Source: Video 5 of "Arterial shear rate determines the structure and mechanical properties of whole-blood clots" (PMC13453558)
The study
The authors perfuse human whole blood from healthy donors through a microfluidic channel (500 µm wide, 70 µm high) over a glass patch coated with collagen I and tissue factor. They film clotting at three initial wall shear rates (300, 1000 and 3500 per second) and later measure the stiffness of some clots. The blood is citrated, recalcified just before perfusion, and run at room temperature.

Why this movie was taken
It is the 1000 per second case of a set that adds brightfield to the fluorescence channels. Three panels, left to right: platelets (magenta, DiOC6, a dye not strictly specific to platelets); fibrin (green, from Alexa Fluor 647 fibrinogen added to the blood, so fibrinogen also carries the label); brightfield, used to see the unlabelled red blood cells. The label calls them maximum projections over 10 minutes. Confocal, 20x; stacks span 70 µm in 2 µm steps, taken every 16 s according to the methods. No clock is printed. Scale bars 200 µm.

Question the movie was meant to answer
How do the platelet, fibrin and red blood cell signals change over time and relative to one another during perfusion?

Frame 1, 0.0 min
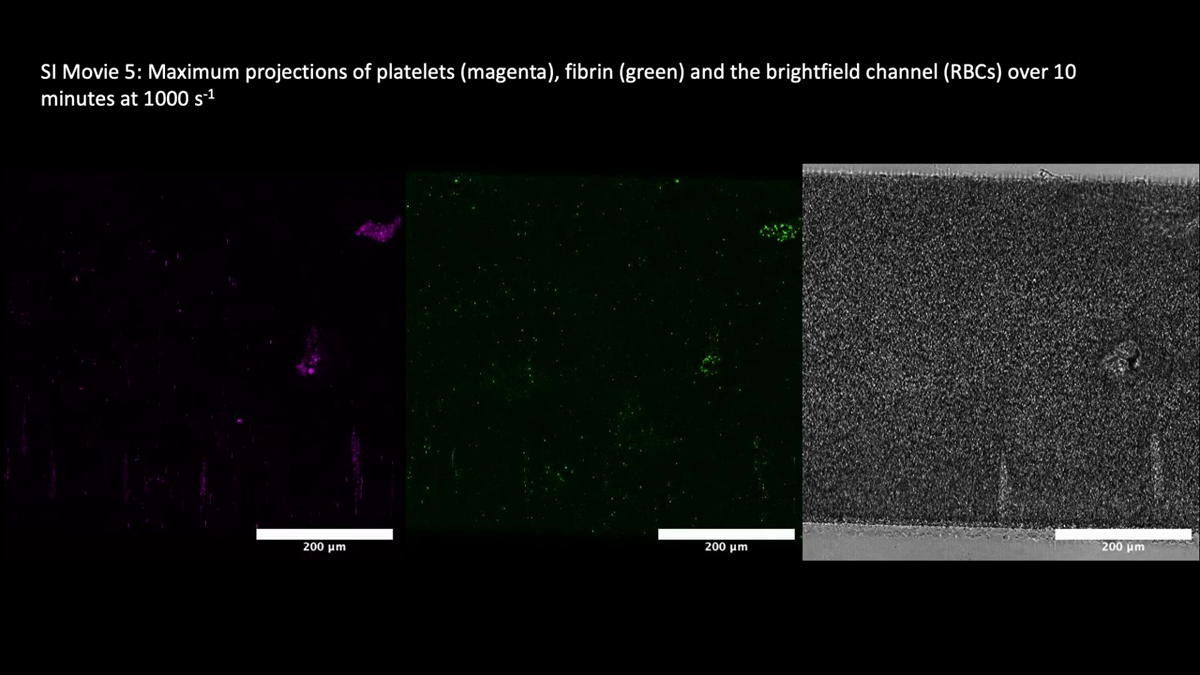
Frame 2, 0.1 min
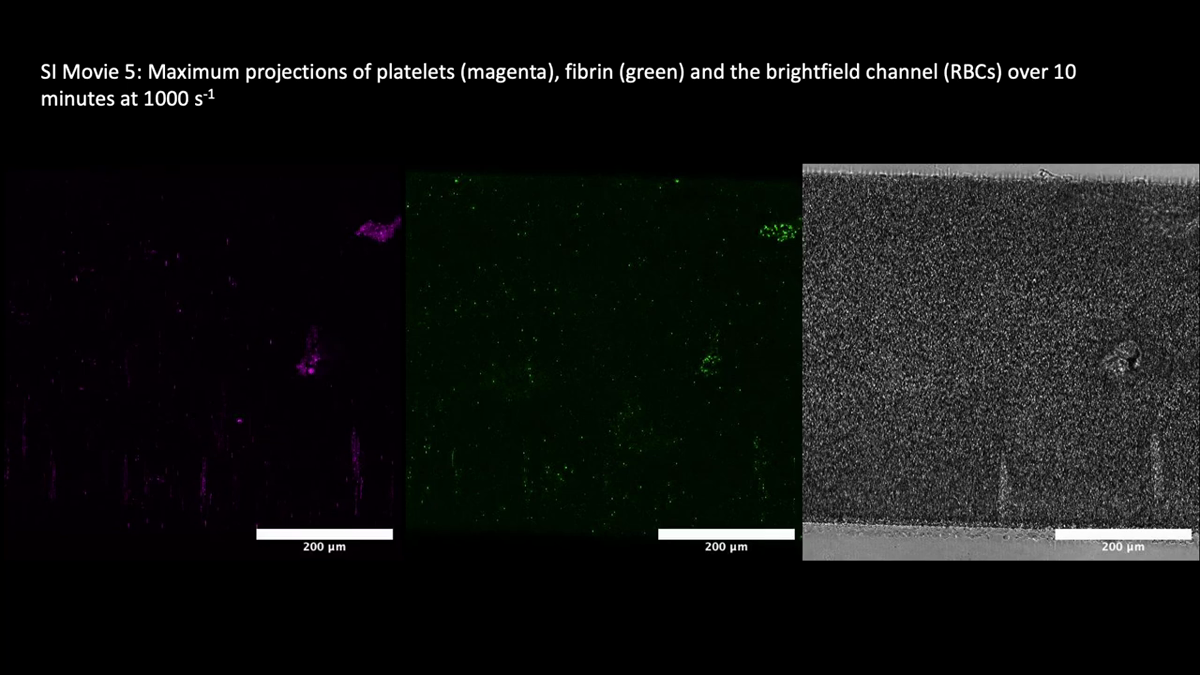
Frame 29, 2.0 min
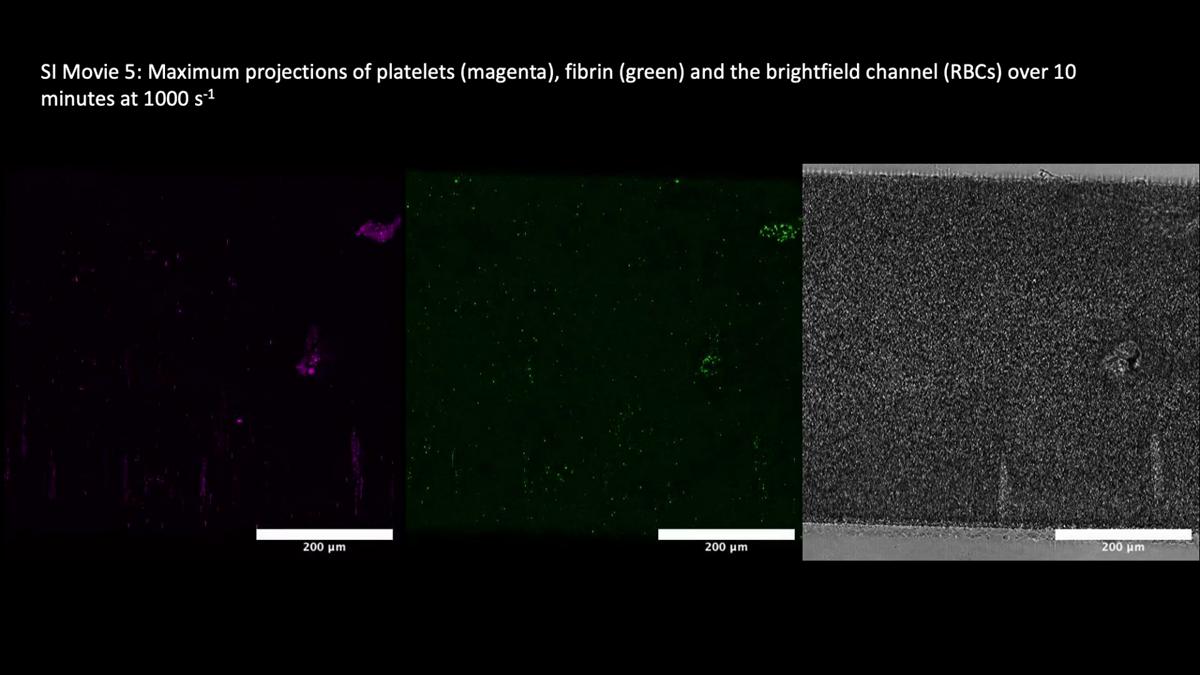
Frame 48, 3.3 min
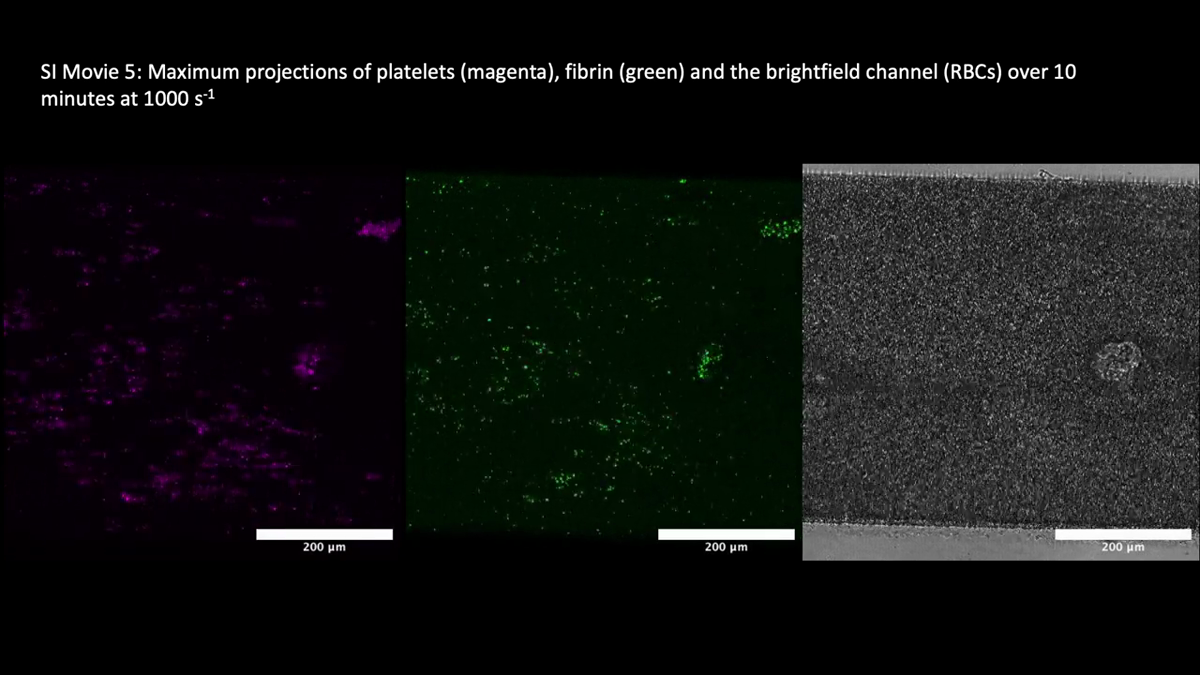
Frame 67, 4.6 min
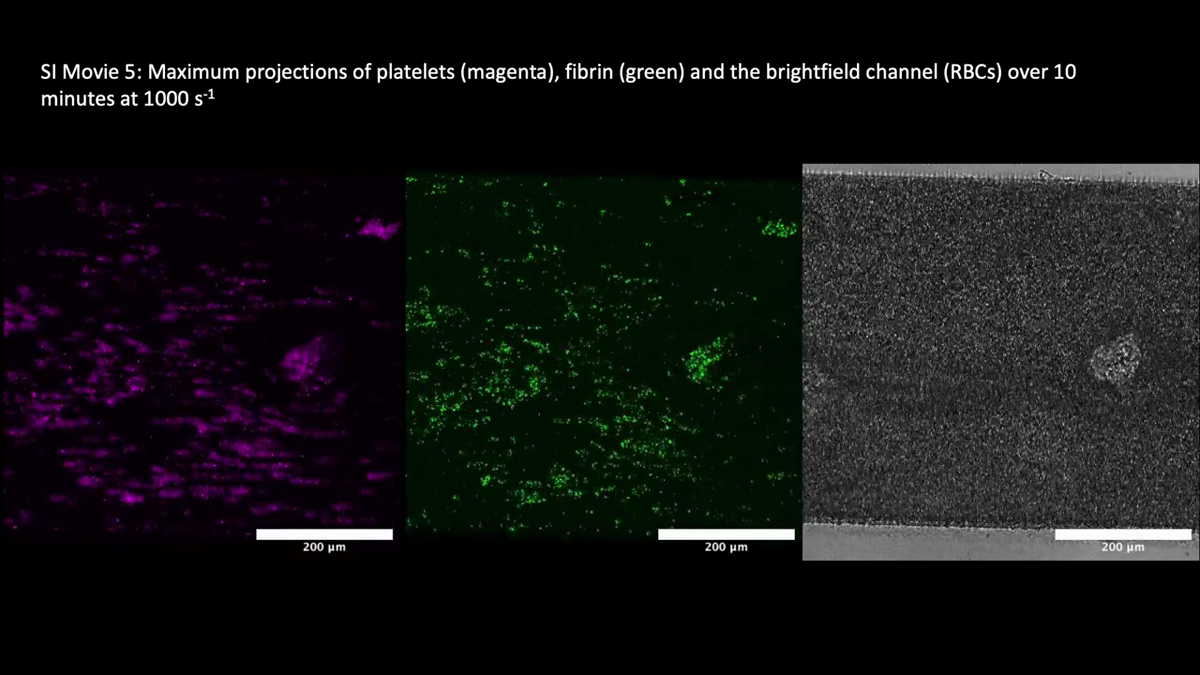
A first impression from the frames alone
Faint fibrin(ogen) clusters in the first view mark where platelets later build up and where the first continuous fibrin forms. In the first view, three faint clusters of label lie where platelet signal is still sparse. Denser puncta with platelet deposits appear at about the same places by 2.8-3.7 min. Two of these areas are among the first to fill with continuous label at 5.1-5.8 min. The notes describe only the two bright aggregates at the start and treat later sites as newly founded. Inference: the surface is prepatterned, perhaps by dense collagen or tissue factor spots that adsorb fibrinogen, or by fibrin already formed before the first view. Local surface chemistry would then set where thrombin first builds up, more than chance platelet arrest. The match is by eye and the clusters are faint.

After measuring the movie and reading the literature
Faint starting stains foretell where clot grows
In one clot grown under flow, faint fibrinogen-label patches (with slight platelet-dye signal) in the first image lie where platelets later gather and the first continuous fibrin forms, which suggests an uneven surface, but the coating was never imaged and other movies did not clearly repeat it.

When whole blood meets a collagen and tissue factor spot, does the clot choose its sites by chance, or does the surface choose? The first reader saw three faint fibrin(ogen) clusters in the first view and suspected the surface. The decisive test, a map of the coating, does not exist here, and the pattern does not clearly repeat in the other movies (0 of 3 testable). What follows rests on one clot.

The clusters are real: 1.5 to 3 grey levels above their surroundings, with none of three control boxes raised. By frame 47 all three stand above the 95th percentile for platelets; by frame 86 two of three do for fibrin. Conversely, six of six first continuous fibrin patches at frame 82, and five of six at frame 86, touch first-view haze, against 1.4 and 2.3 for shifted maps. But the haze is no sure sign: of 14 patches, five stand out for later platelets and four for fibrin. Persisting spots do not explain the match, since label newly added between later stacks is also predicted (r = 0.31, 0.41, 0.44), also outside the clusters. The prediction fades after frame 86.

The clock needs correction. The first 34 frames are essentially one held stack, and two fields alternate, so each new stack is about 32 s. Denser platelets appear by about 0.5 to 1.6 min, not 2.8 to 3.7 min. Frame 86 falls near 5.9 min, close to the paper's fibrin onset.

What is the label? DiOC6 is slightly raised at the clusters too. For the earliest growth the two cannot be separated (haze given DiOC6, r = 0.14, p = 0.07). For the fibrin surge, haze predicts beyond DiOC6 (0.37) while DiOC6 adds nothing. That leans towards a lasting surface difference, but fibrinogen on early-arrested platelets remains a serious rival; at 3500/s early platelet dye, not fibrin label, is the better predictor. Collagen, tissue factor and local thrombin are untested.

The paper reports that platelets adhere first and nucleate fibrin. None of its six figures shows the starting clusters. That surface composition affects platelets and fibrin is known from designed microspots. What is left is a single case in which faint first-view label within a nominally uniform spot marked later sites. Its main use is as a caution: map the coating before perfusion, with a thrombin-inhibitor control.

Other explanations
1. Early-arrested platelets or fragments carrying fibrinogen seed growth, with no prepattern: about 27%. For: first-view DiOC6 and fibrin label correlate (0.55-0.58); starting DiOC6 predicts fibrin-label growth given haze at 37-47 (r=0.22) and 47-76 (r=0.21); in Movie 6 DiOC6, not fibrin label, is the better predictor. Against: for the surge at frames 76-86 haze predicts (0.37 given DiOC6) and DiOC6 does not (0.00); the patches are diffuse. One interval of one clot.

2. Trace fibrin formed before the first view: about 10%. For: label does not distinguish fibrin from fibrinogen. Against: the paper places network formation at 6-8 min; no fibres are seen in frame 1.

3. Artefact as a complete account (autofluorescence, compression, drift, shading): about 8%. Against: drift 1 px or less; gradient removed; increments between later stacks are predicted; control boxes flat. Autofluorescence of a dense coating spot is not excluded; it would undo the fibrinogen claim but not the prepattern.

Label alone is not sufficient: the upper-right starting aggregate is bright at once, yet by eye its surroundings fill only near frame 99.

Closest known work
Nearest opened: PMC7368055. Microspots of defined collagens with or without tissue factor, whole blood, 1000/s shown, same DiOC6 and AF647-fibrinogen labels; surface and tissue factor affect thrombus build-up and fibrin kinetics, platelet adhesion primes fibrin, and fibrin thresholds are set above fibrinogen binding. Same: local surface composition affects deposition. Differs: designed spots compared with each other. Left as new: within one nominally uniform spot, first-view label marks later sites, in one clot.
PMC7037340 (opened): effect of assay variables including collagen coating concentration on platelet deposition; compares channels, no within-spot map in the passages read.
PMC5838801 (abstract only): platelet GPVI recognises immobilised fibrinogen and fibrin, a possible route.
PMC6748893 (abstract only): platelet, thrombin and fibrin kinetics on collagen/tissue factor under arterial shear.
Eight searches returned no within-spot prediction; several returned mostly unrelated papers, so this is weak evidence of absence.

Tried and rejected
Increments that subtract the first view were rejected as biased negative. Drift, large-scale gradient and static persistence do not account for the result; shifts along the flow only leave it standing through frame 86 but weaken later results. My earlier reading of the left-edge patch as an exception was dropped: it touches first-view haze. Vertical streaks in all channels of frame 1 vanish by the next stack, are unexplained, do not predict later fibrin, and may feed the DiOC6-fibrin label correlation. A brightfield counterpart was not established: A and B slightly brighter, C slightly darker than average. Thresholds for haze patches were chosen after seeing the maps; two gave similar results.

